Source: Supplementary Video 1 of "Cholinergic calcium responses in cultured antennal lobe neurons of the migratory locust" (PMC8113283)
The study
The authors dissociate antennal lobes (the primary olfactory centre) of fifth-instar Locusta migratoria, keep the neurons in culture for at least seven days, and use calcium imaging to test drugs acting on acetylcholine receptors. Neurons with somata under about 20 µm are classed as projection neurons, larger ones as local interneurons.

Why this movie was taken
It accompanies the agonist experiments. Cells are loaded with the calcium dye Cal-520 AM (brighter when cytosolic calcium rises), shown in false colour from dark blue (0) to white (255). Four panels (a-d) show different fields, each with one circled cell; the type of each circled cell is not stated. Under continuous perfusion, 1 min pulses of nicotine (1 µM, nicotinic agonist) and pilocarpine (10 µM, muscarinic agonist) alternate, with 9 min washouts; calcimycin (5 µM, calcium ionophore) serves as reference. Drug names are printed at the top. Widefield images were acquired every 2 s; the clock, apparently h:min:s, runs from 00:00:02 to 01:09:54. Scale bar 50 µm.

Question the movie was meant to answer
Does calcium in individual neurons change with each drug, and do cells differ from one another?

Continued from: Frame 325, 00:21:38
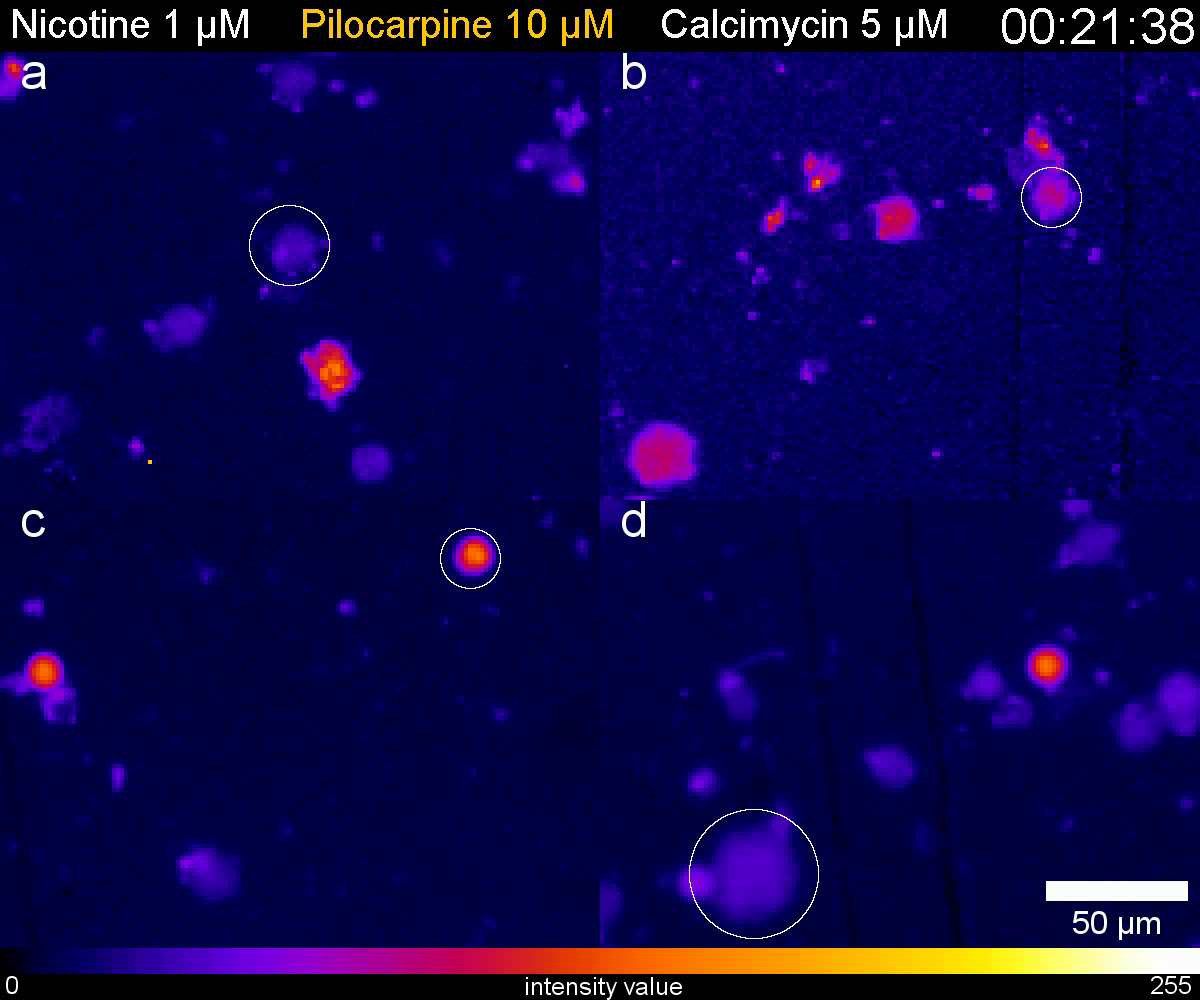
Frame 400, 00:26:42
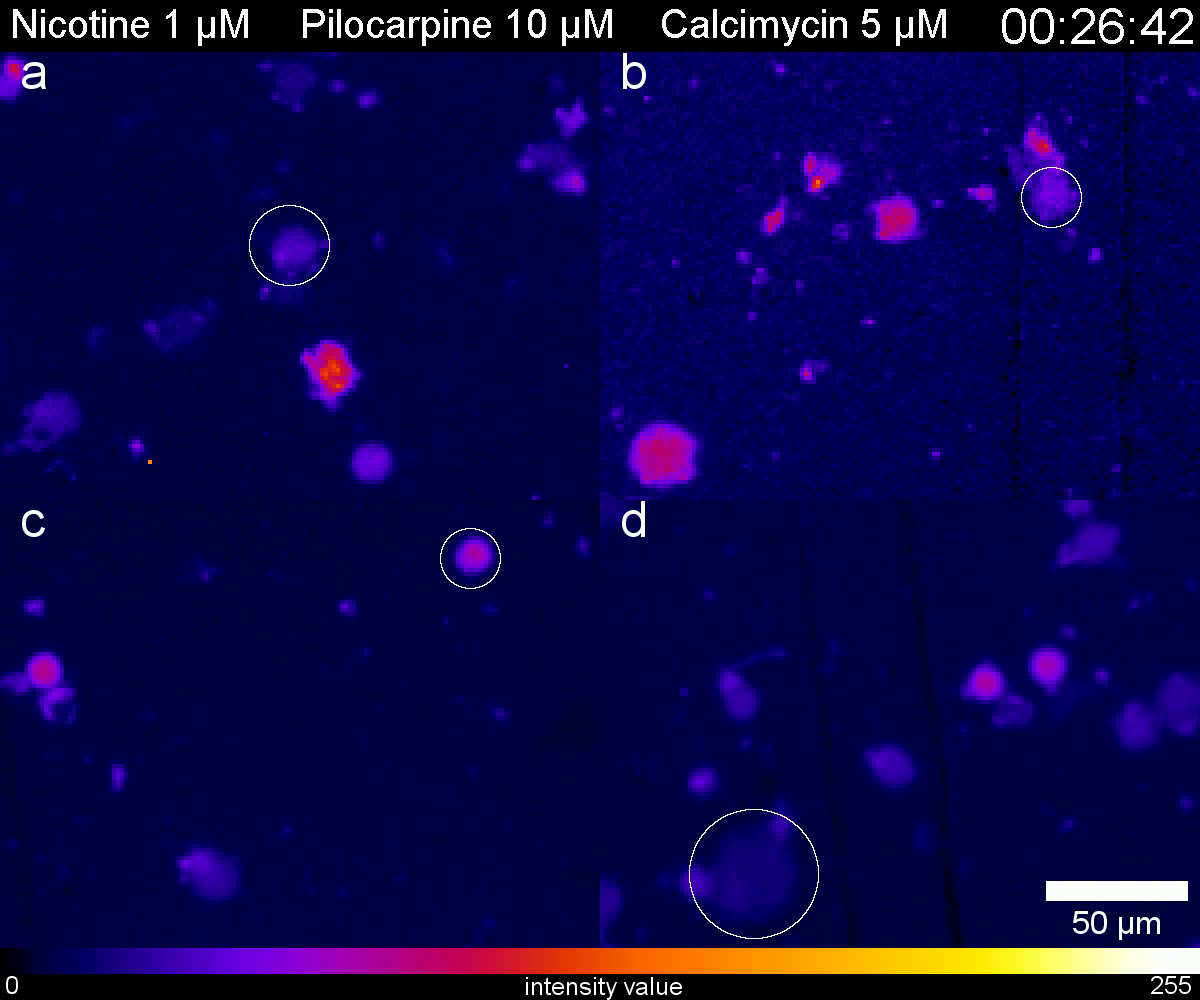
The pilocarpine responses outlast the cue and then subside, each cell on its own schedule. With the drug no longer marked, d's large soma is higher still at 22:26, holds that plateau until about 23:14, then sinks steadily to well below its 21:38 level. In b the circled soma peaks as the cue ends, stays raised until 23:14 and is nearly back down by 24:10. The elongated cell in a peaks near 22:50 and is still high at 23:14, while its circled neighbour shows no comparable rise. Such lag fits slow G-protein signalling and store release, although residual drug in the bath could also prolong it. d's large soma had lost most of its nicotine rise about a minute after that pulse ended, so its size alone does not explain the long plateau.

The small circled neuron in c drops sooner, by 23:14, but brightens modestly again at 24:58 and 26:42. Its clustered neighbour recovers by 24:10 and rises again by the end; in d, a neuron beside the fluctuating one switches on by 25:46. Without a marked drug, these look like spontaneous or drug-primed activity. The uncued rises in c's circled soma are far smaller than its rise with the drug, so pilocarpine remains the best explanation for most of that one.

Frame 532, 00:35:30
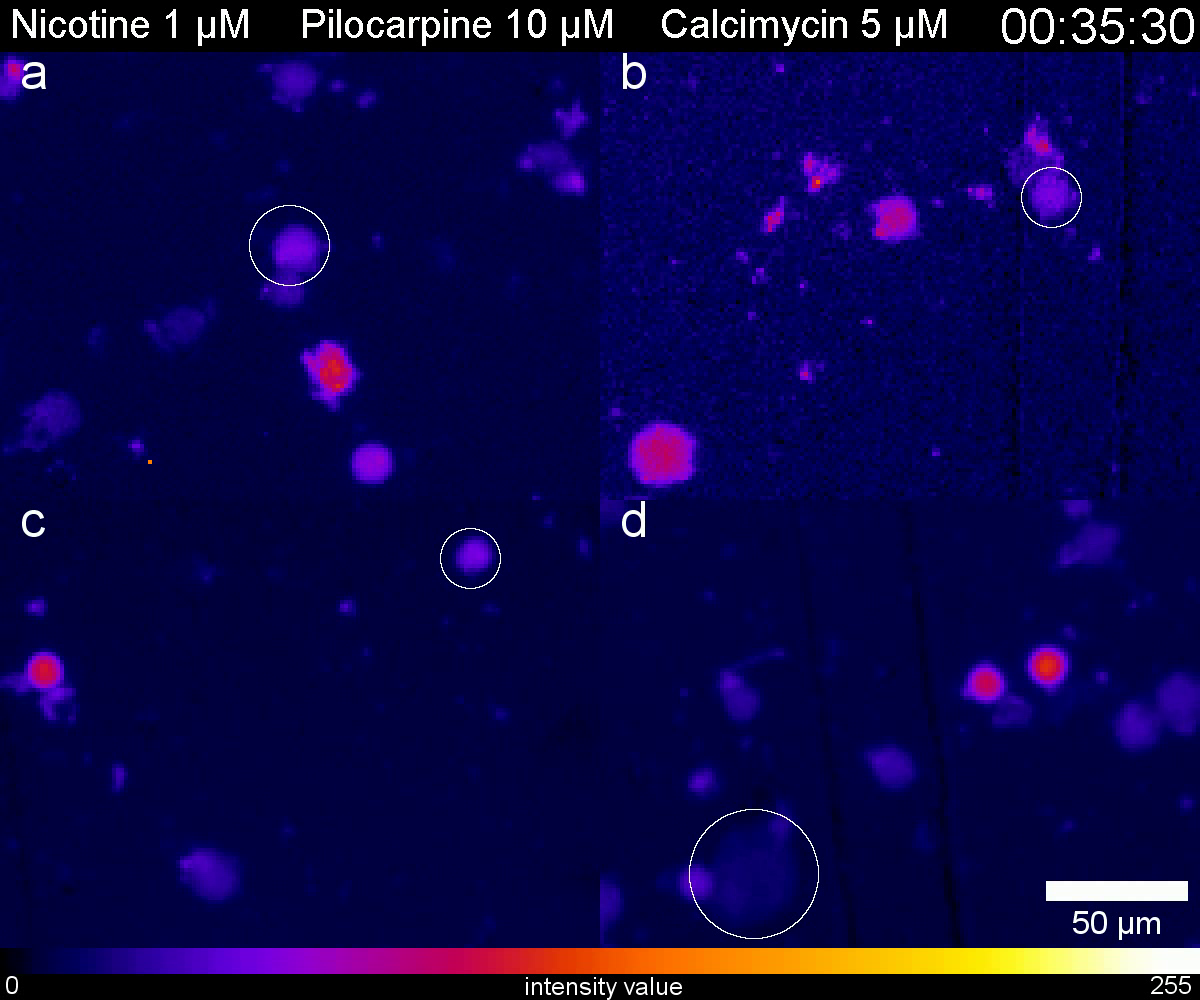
The neurons answer a second nicotine pulse, marked in the header from about 31:06 to 31:54. a's circled soma, silent to pilocarpine, brightens strongly again, d's large soma rises about as much as in the first pulse, and b's gains a little. The elongated cell in a joins in, so it responds to both drugs. Several uncircled neurons in a and d also rise, as does the mid-sized rounded body in b. Nicotinic receptors in these cells have therefore probably recovered from any earlier desensitization, and the differences between cells look repeatable. c's circled neuron, quiet beforehand, rises at the cue to nearly the same height as before, which favours the drug over chance activity.

By 33:54 most responders are near baseline, consistent with brief channel-driven entry and prompt clearance, although a round neuron in a, already unsettled from about 26:00, stays raised. a's bright irregular body brightens with this pulse too, as a living cell would.

Three uncircled neurons follow their own rhythms. c's clustered cell is high at 28:02 and 29:38, while the small pair in d rises and falls out of step before the response; all three rise again at 35:30, which favours spontaneous activity. A brief, modest late rise in a's circled soma remains unexplained.

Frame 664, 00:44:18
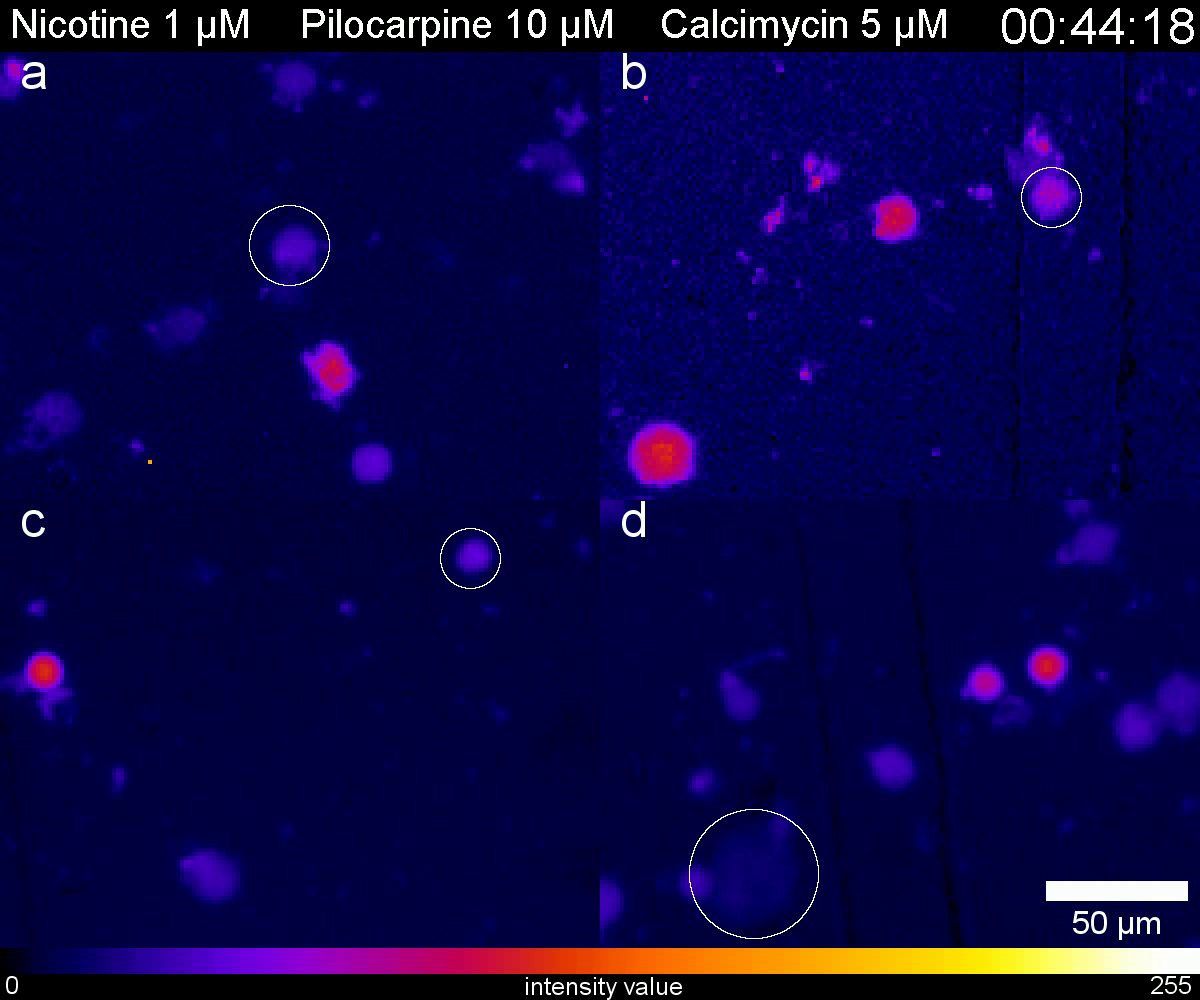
The neurons answer a second pilocarpine pulse, and most circled cells repeat their earlier choices. With the drug marked from about 41:06, Cal-520 rises sharply in c's circled soma, stays high at 42:42 and is back down by 44:18. This cell was quiet for minutes beforehand, so pilocarpine is again the best explanation. b's circled soma again lags, rising modestly at 41:22, strongly by 42:42, and remaining partly raised, as slow muscarinic signalling would predict. a's circled nicotine responder stays silent while its elongated neighbour brightens and recovers.

d's large soma shows no rise at all this time, although the small body at its edge does respond, so the drug probably reached it; desensitized receptors or incompletely refilled stores could explain the silence.

Two rounded bodies in b also brighten, the smaller one with the drug and the largest only by a slow gain that starts before the cue, while nearby debris does not, so they may be living cells rather than damaged ones. c's clustered neuron and d's small pair keep fluctuating before and after the cue, so their peaks cannot be credited to pilocarpine alone.

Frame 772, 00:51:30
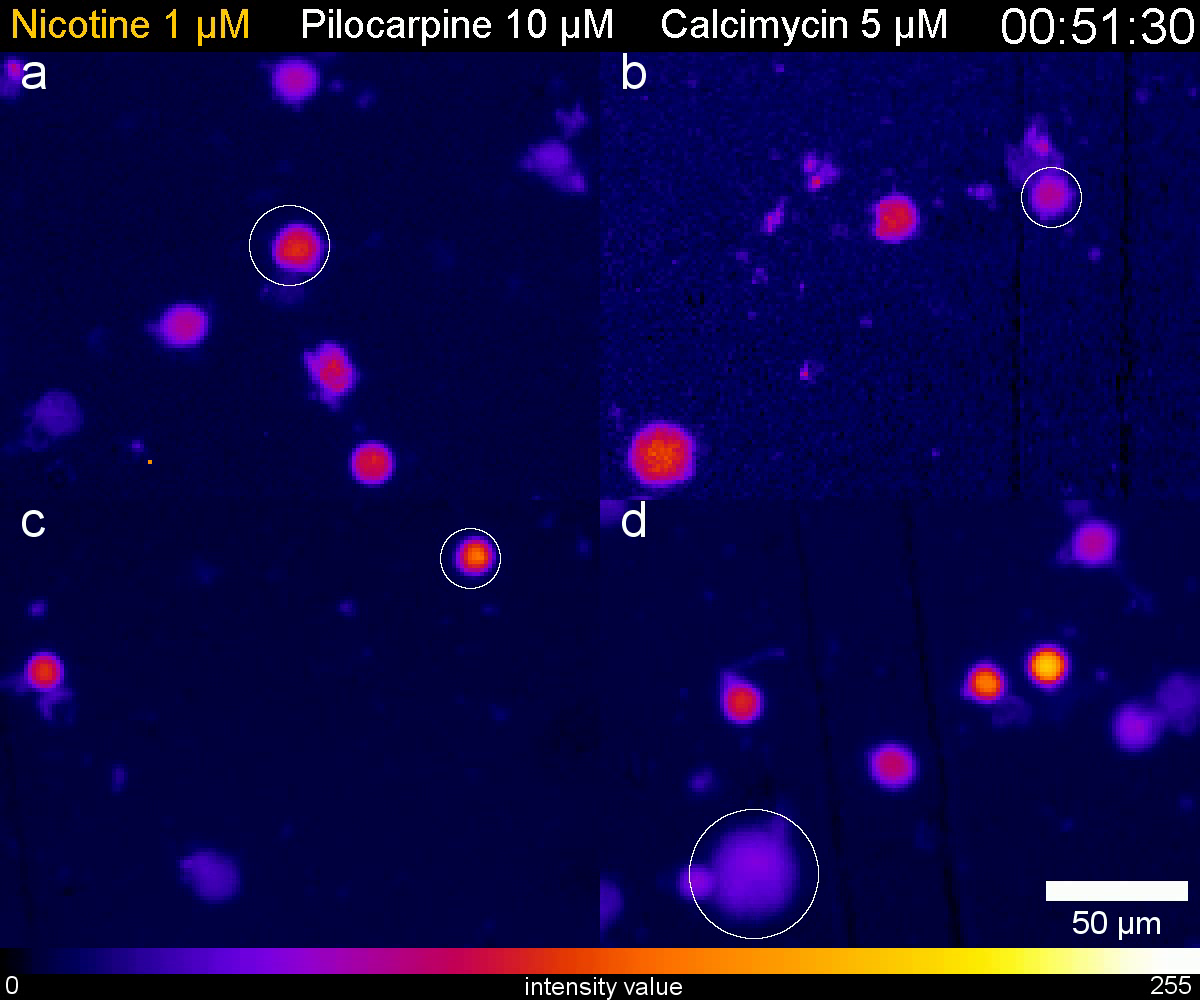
The neurons answer a third nicotine pulse after several minutes of relative quiet. With the drug marked from about 51:06, Cal-520 rises strongly by 51:30 in the circled somata of a and c and in several uncircled cells of a and d, while b's makes a modest gain, its largest to nicotine so far. The elongated cell in a, which also answers pilocarpine, joins its circled neighbour as it did in the first two pulses. It therefore probably carries both receptor types, whereas the circled cell shows only the nicotinic response. c's circled neuron has now risen with all five agonist pulses, each time more than in any drug-free stretch so far, so a drug response is credible there.

d's large soma, flat until 51:14, now brightens throughout, already well past its peaks in the first two pulses. Its nicotine response has grown rather than desensitized, so its missing second pilocarpine response probably reflects muscarinic signalling or stores, not general failure.

Some activity precedes the cue: d's small pair and b's largest rounded body are already raised at 50:10, and d's pear-shaped neuron has begun brightening. Only their later gains, if any, can be linked to nicotine.

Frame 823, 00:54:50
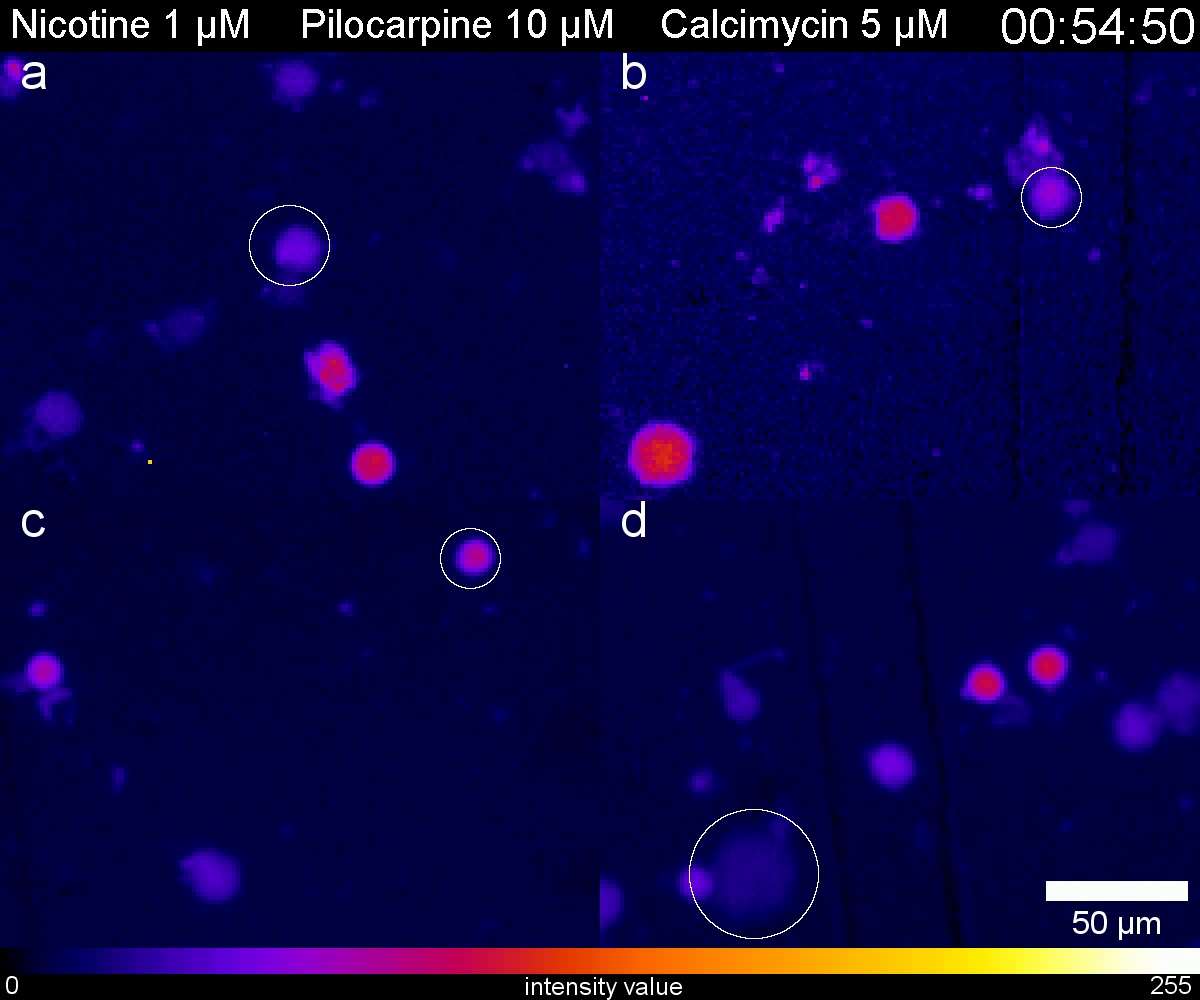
The neurons clear most of their nicotine-evoked calcium once the pulse ends, each at its own pace. At 52:02, with nicotine no longer marked, a's circled soma is already falling, while d's large soma and several neighbours are at or slightly above their 51:30 level, probably because residual drug lingers. By 52:34 d's large soma has lost more than half of its rise, and a's is nearing its floor by 53:06. c's circled neuron holds its rise until 52:34 and drops by 53:38, suggesting longer calcium entry or slower extrusion. b's loses most of its small gain within a minute.

c's large lower neuron, almost unresponsive to every earlier pulse, fires a single late transient: it starts to climb during the pulse, peaks near 52:26 at about twice its resting signal and is nearly down by 53:06. Nicotine may have brought this cell just to threshold.

d's large soma clears this load much faster than its first pilocarpine response, although the two reached the same height. Prolonged muscarinic signalling or store release therefore fits that plateau better than weak extrusion.

d's small pair dips, then brightens again by 54:18 without a marked drug, consistent with spontaneous activity. The lowest round neuron in a stays raised.

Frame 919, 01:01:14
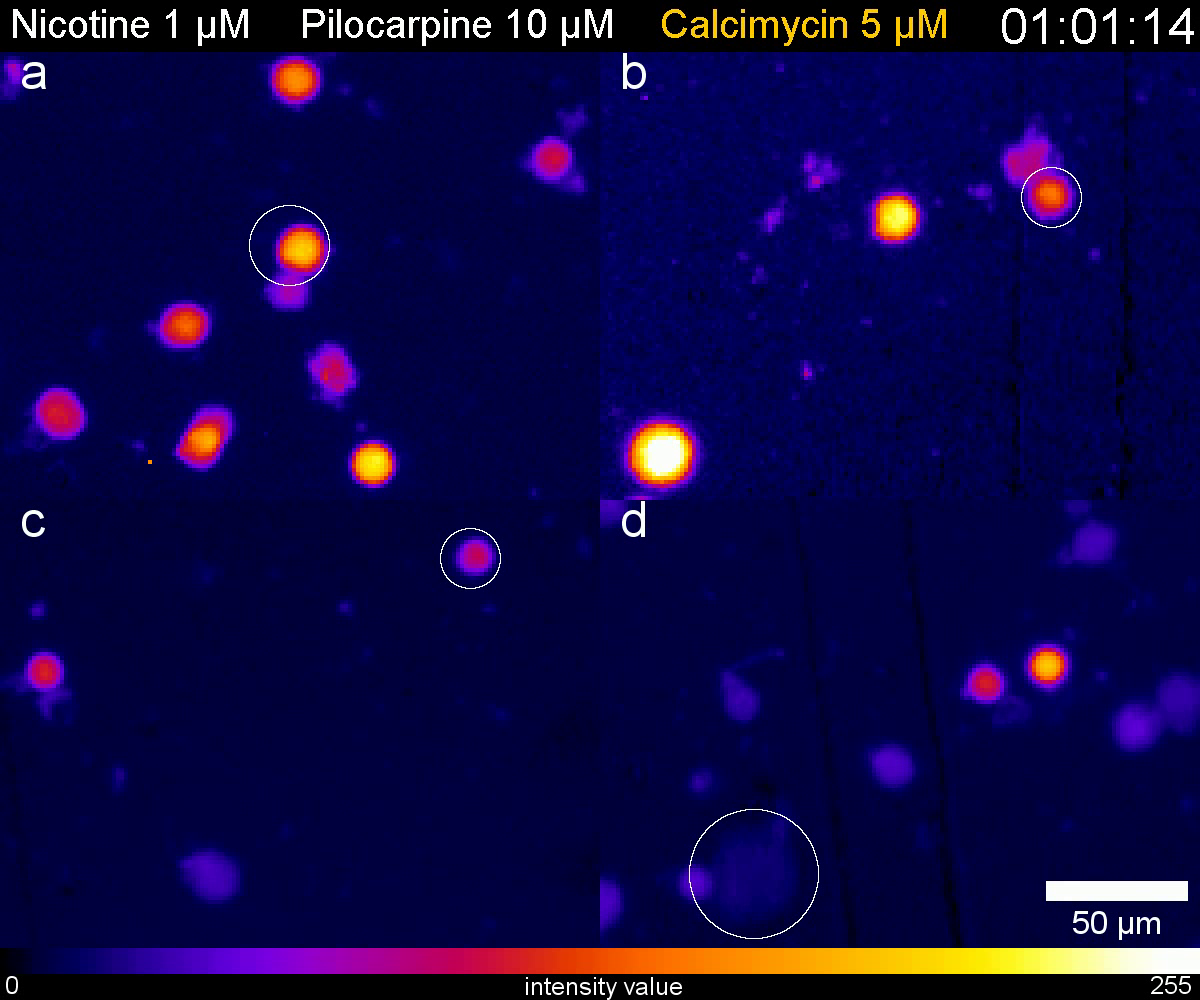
Calcimycin now raises calcium in nearly all neurons of a and most round cells of b, whatever their receptor preferences. The ionophore is marked from about 01:01:06, and by 01:01:14 Cal-520 has jumped strongly in a's circled soma and most uncircled neighbours, and in b's circled soma and both large rounded bodies. Calcimycin exchanges calcium for protons across membranes, so calcium runs down its gradient into the cytosol, probably from both medium and stores. b's circled cell could therefore report a large rise, making its weak nicotine answers a matter of receptors or coupling rather than dye. The irregular body touching it also begins to brighten, so it is probably a living cell, whereas the small debris in b stays unchanged. a's irregular body, which had answered nicotine, barely moves yet. A bright elongated body in a, absent eight seconds earlier, is probably a loose cell carried in.

Cells in c and d show no comparable jump, perhaps because the drug arrives later there. c's circled neuron rises near 57:50 and falls by 01:00:10 without a cue, but reaches well below its drug-evoked peaks. d's right-hand paired cell swings up and down and was already bright before calcimycin; its central round neuron also flickers throughout, and b's largest rounded body was climbing beforehand.

